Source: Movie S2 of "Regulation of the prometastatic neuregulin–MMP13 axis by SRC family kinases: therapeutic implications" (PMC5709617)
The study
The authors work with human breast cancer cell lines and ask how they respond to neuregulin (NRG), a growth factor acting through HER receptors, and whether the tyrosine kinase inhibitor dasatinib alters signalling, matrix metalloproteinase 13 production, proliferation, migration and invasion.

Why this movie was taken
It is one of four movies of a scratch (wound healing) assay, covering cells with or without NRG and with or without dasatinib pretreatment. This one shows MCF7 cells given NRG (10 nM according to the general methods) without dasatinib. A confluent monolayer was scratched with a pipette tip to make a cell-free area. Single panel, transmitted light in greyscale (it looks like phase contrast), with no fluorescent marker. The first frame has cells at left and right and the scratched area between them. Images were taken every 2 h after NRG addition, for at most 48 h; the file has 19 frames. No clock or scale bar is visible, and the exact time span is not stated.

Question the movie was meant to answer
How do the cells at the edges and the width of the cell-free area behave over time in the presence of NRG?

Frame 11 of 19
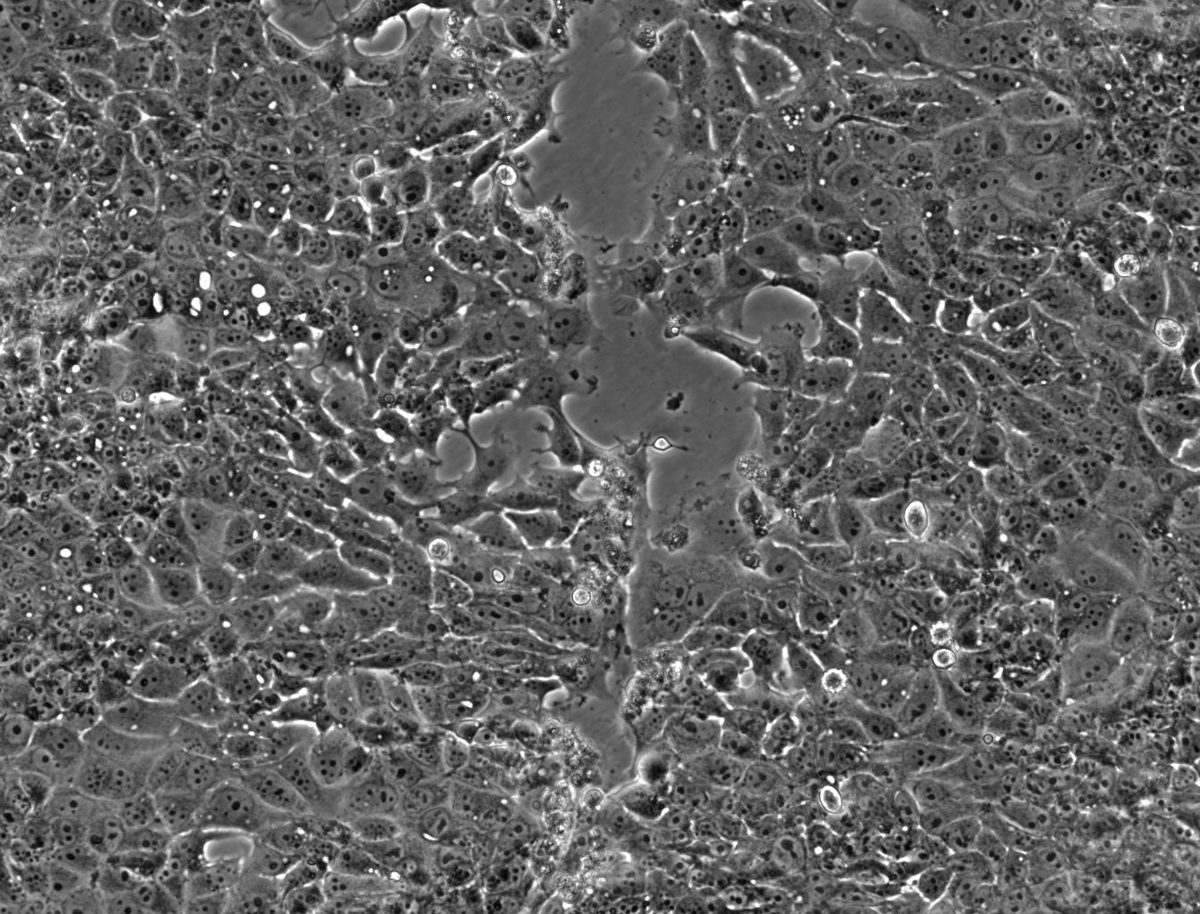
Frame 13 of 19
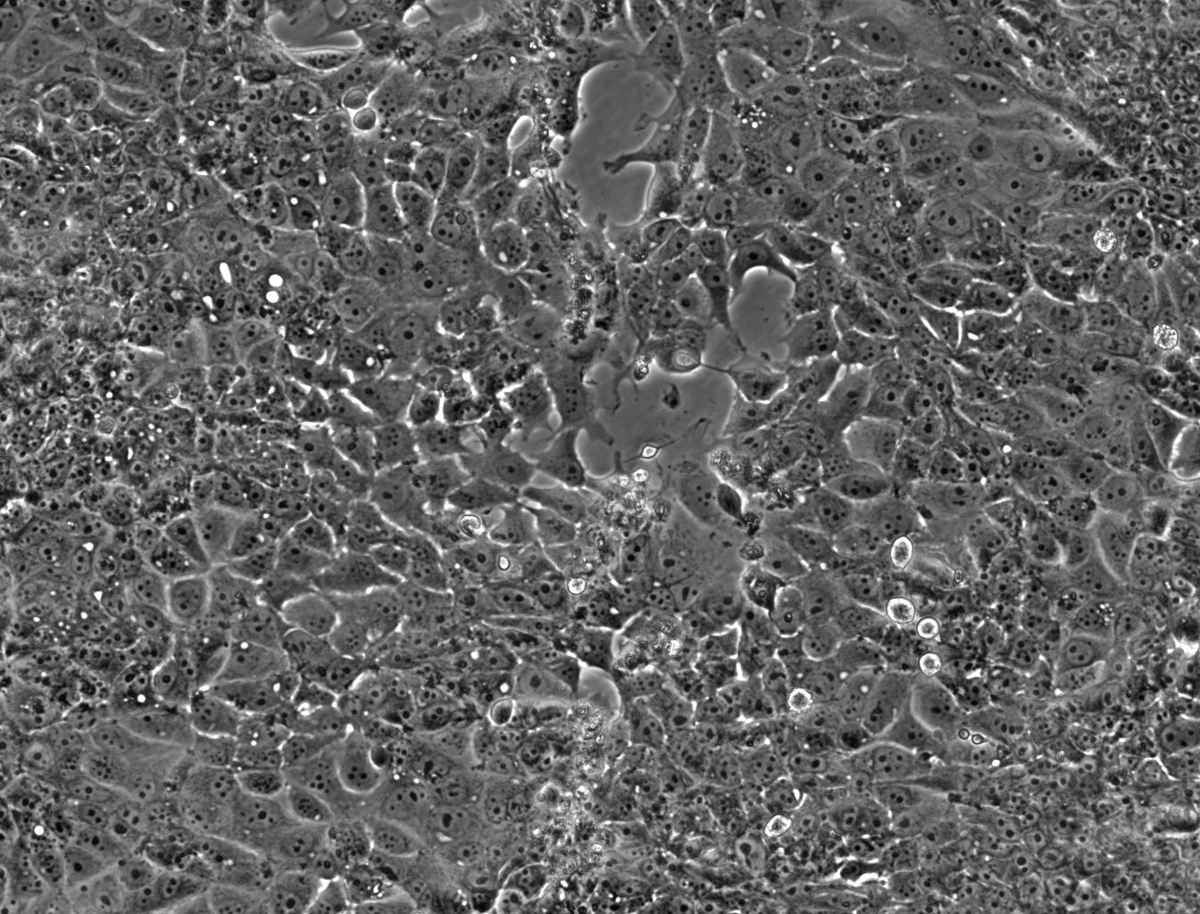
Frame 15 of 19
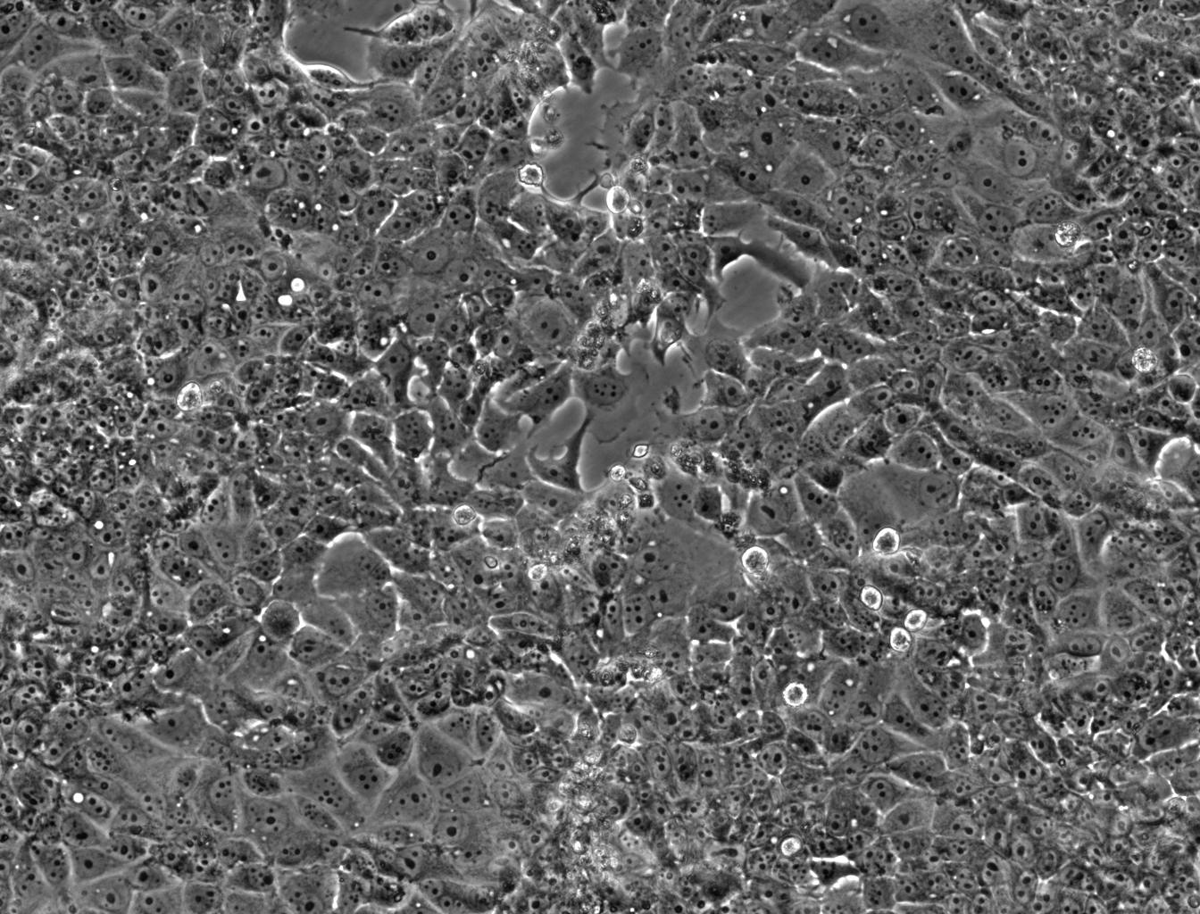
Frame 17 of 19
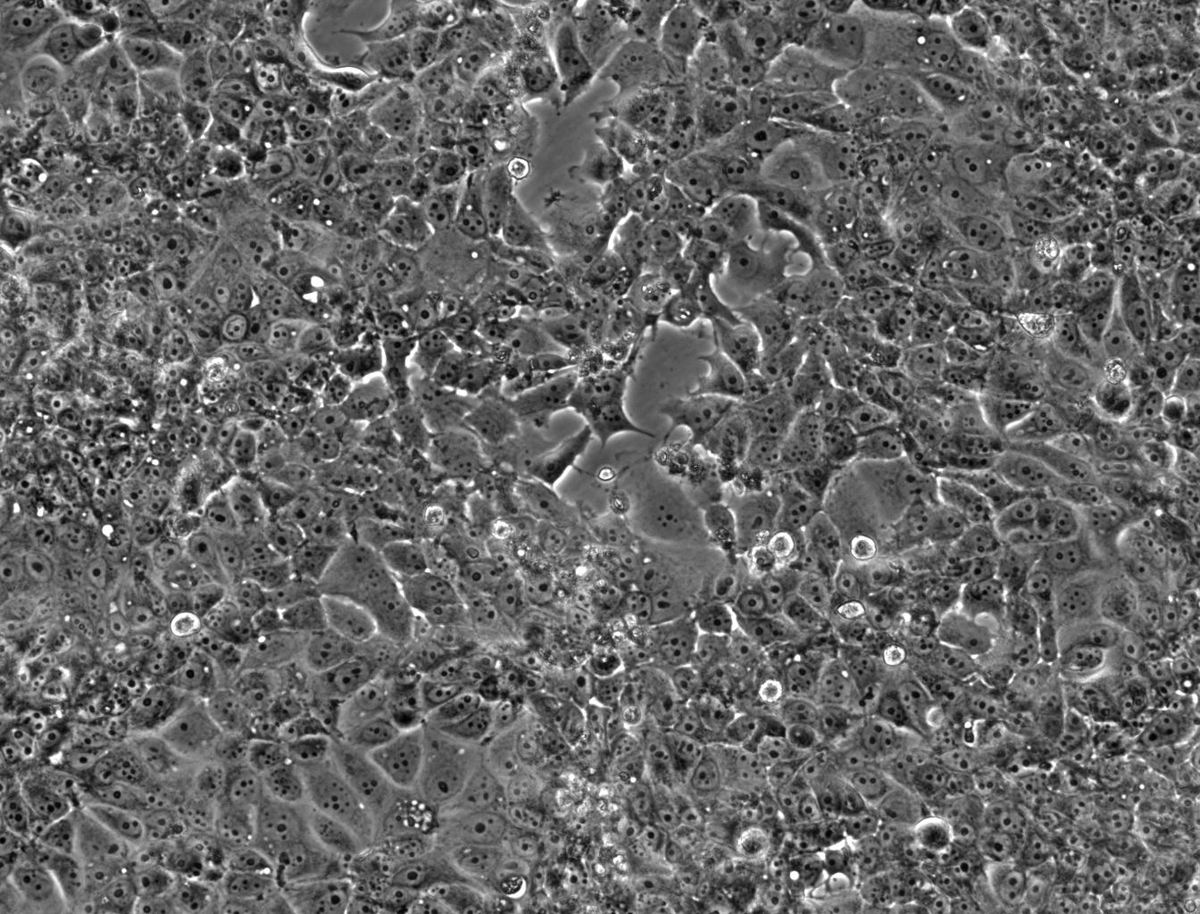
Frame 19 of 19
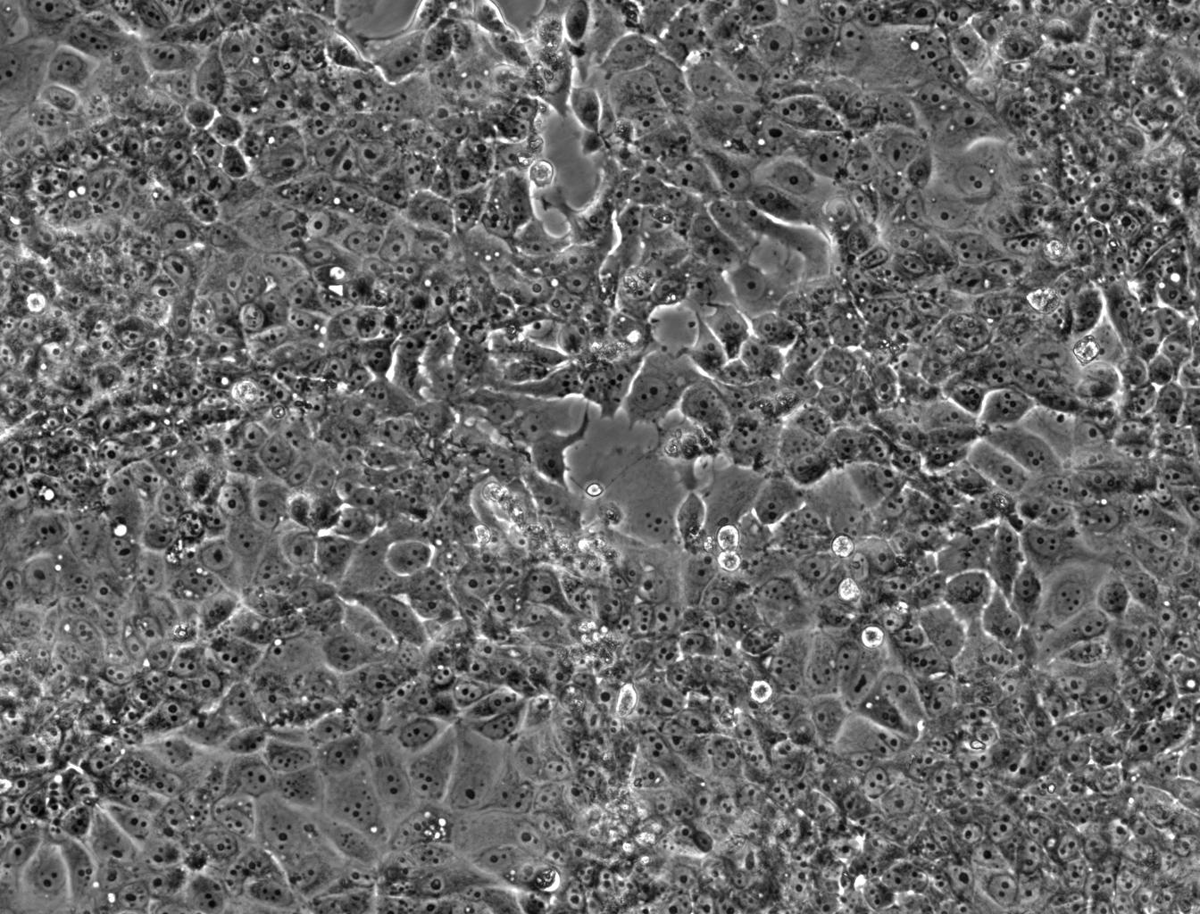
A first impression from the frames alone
The sheets keep converging by more than the remaining bare area seems to need. Seen: from frame 11 to 19, bright bodies on one sheet and persistent round cells on the other each move roughly 6% of the field width toward the seam (by eye), about 12% combined. Only about 4% of the field was still bare at frame 11. The motions are opposite, so stage drift cannot explain both. Inference: inward flow outlasts contact, so cells near the seam should become narrower, taller, overlapping or displaced along the seam, unless closing openings elsewhere absorb the flow. In many epithelia contact is expected to stop forward movement, so persistent flow after closure is a distinct behaviour that edge-based closure curves miss.

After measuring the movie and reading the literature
Cell sheets keep flowing inward after meeting
In one movie, two sheets of neuregulin-treated breast cancer cells kept moving toward each other for the last eight recorded intervals, after most of their fronts had met, by more than the shrinking gaps explain; why they did so, and where the surplus cells went, is untested.

What cannot be shown comes first. This is one field. None of the paper's three other movies closes, so neither repetition nor a role for neuregulin can be tested. No valid density measure was obtained: my dark-dot proxy missed an artificial 1.39-fold squeeze, so I withdraw it. Cause, and the fate of surplus cells, are inference.

What is seen is solid. The first reader noticed that the sheets seem to keep converging when little bare dish remains. In 24 of 24 band-intervals from frame 11 to 19, the left flank moved right and the right flank left. Flank material moved +63 and -66 px, matching the reader's tracers at about +78 and -74 px. All 20 full-length flank tracks moved inward, although 13 of the 21 full-length tracks contain bright spots; the 8 without them also all moved inward. Of the shorter tracks, 46 of 48 did. Flipped image pairs give almost no matches, and dasatinib-treated fields show almost no net flow.

Gaps do not account for it. The distance between flank lines fell 129 px, while bare area shrank by 24-32 px of equivalent width. In the bottom band, closed from about frame 11-12, tissue area fell 11%, including 5% after frame 15 with no loss of bare area. Shrinkage is concentrated in the central third (to about 0.72), while flanks change little. A synthetic test shows that the method distinguishes uniform from seam-only convergence at this image quality, though fewer than half of the central vectors are usable. Speed decays, from about 40 px per interval before closure to 10 px in the last one. At 2 h spacing (Methods) this spans about 16 h.

The reader's inference that seam cells become narrower, taller, overlapping or displaced is not demonstrated. Close-set nuclei and granular heaps lie at the bottom seam at frame 19, but heaps were partly there at frame 11, and large flat cells lie nearby.

I lean, at about 45%, to pressure from tissue beyond the frame relaxing into a stretched centre; persistent directed crawling (35%) fits nearly as well. Colliding MDCK sheets show flow after contact for 15-20 h when mismatched, but equal pairs reverse soon after contact. The absence of free outer edges here may explain the difference. What is left as new is one non-reversing case in another cell type.

The paper measures open area only. The modest lesson is that, in this field, tissue flow outlasted what an edge-based closure curve records.

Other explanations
Drive: persistent directed crawling after contact, about 35%. FOR: smooth decay; equally compatible with the flow profile. AGAINST: flow lasts 8 intervals (about 16 h at 2 h spacing); nothing here separates it from pressure. Other or mixed drive (e.g. contraction at the seam, proliferation outside the frame): about 20%; FOR: NRG promotes proliferation in the paper (Fig. 5A) and seam contraction would also draw the flanks inward; AGAINST: neither was seen or measured here.
Artefacts and trivial accounts: (a) closing gaps explain all of it, about 3%: FOR gaps shrink; AGAINST 24-32 of 129 px, and the bottom band compresses without gap loss. (b) drift, or bodies sliding on stationary cells, about 2%: FOR 13 of 21 long tracks include bright spots; AGAINST opposed flows in 24 of 24 band-intervals, and 8 of 8 long tracks without bright spots move inward. (c) seam figure of 28% substantially wrong, about 15%: FOR fewer than half the central vectors usable; AGAINST synthetic recovery.
Sink, a separate question: crowding, overlap or layering, extrusion and cell loss are not distinguished. FOR: granular heaps, rounded cells and small close-set nuclei at frame 19. AGAINST: heaps were partly present at frame 11, and large flat cells lie just left of the bottom seam.

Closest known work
PMC9276766 (opened), colliding MDCK sheets: same = velocimetry before and after contact, post-contact flow down density gradients, 15-20 h of boundary motion in mismatched pairs. Differs = in equal pairs convergent motion became divergent shortly after collision; those islands had free outer edges. Left as new: convergence from both sides, without reversal, over 8 intervals in one NRG-treated MCF7 scratch whose sheets extend beyond the frame.
PMC13404738 (opened in passages; preprint), epicardial gap closure driven by growth pressure: same = pushing from behind; after closure traction persists but loses direction in the TGF-beta1 group. Differs = circular gap, other cells; no prolonged convergence in the passages read.
PMC13265752 (abstract only): higher cell density and thickness after mouse palate closure; in vivo, no flow.
PMC5990758 (abstract only): velocity far behind migrating fronts depends on density; no closure described.

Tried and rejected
Drift, chance matches, gap closing, bodies sliding over cells, smoothing of a uniform flow into a seam-like one: rejected as above. Dark-dot density: no seam rise in frames 11-19 (bottom seam 32.2 to 28.0 per 10^4 px), but the proxy failed its positive control, so it is evidence neither for nor against. Manual nuclear counts were not done. Against my reading: 1 of 21 left and 1 of 27 right tracks of >=4 intervals moved outward; large flat cells persist near the seam; the nearest published equal-pair result reversed. Literature searches cover only titles and abstracts of open papers.

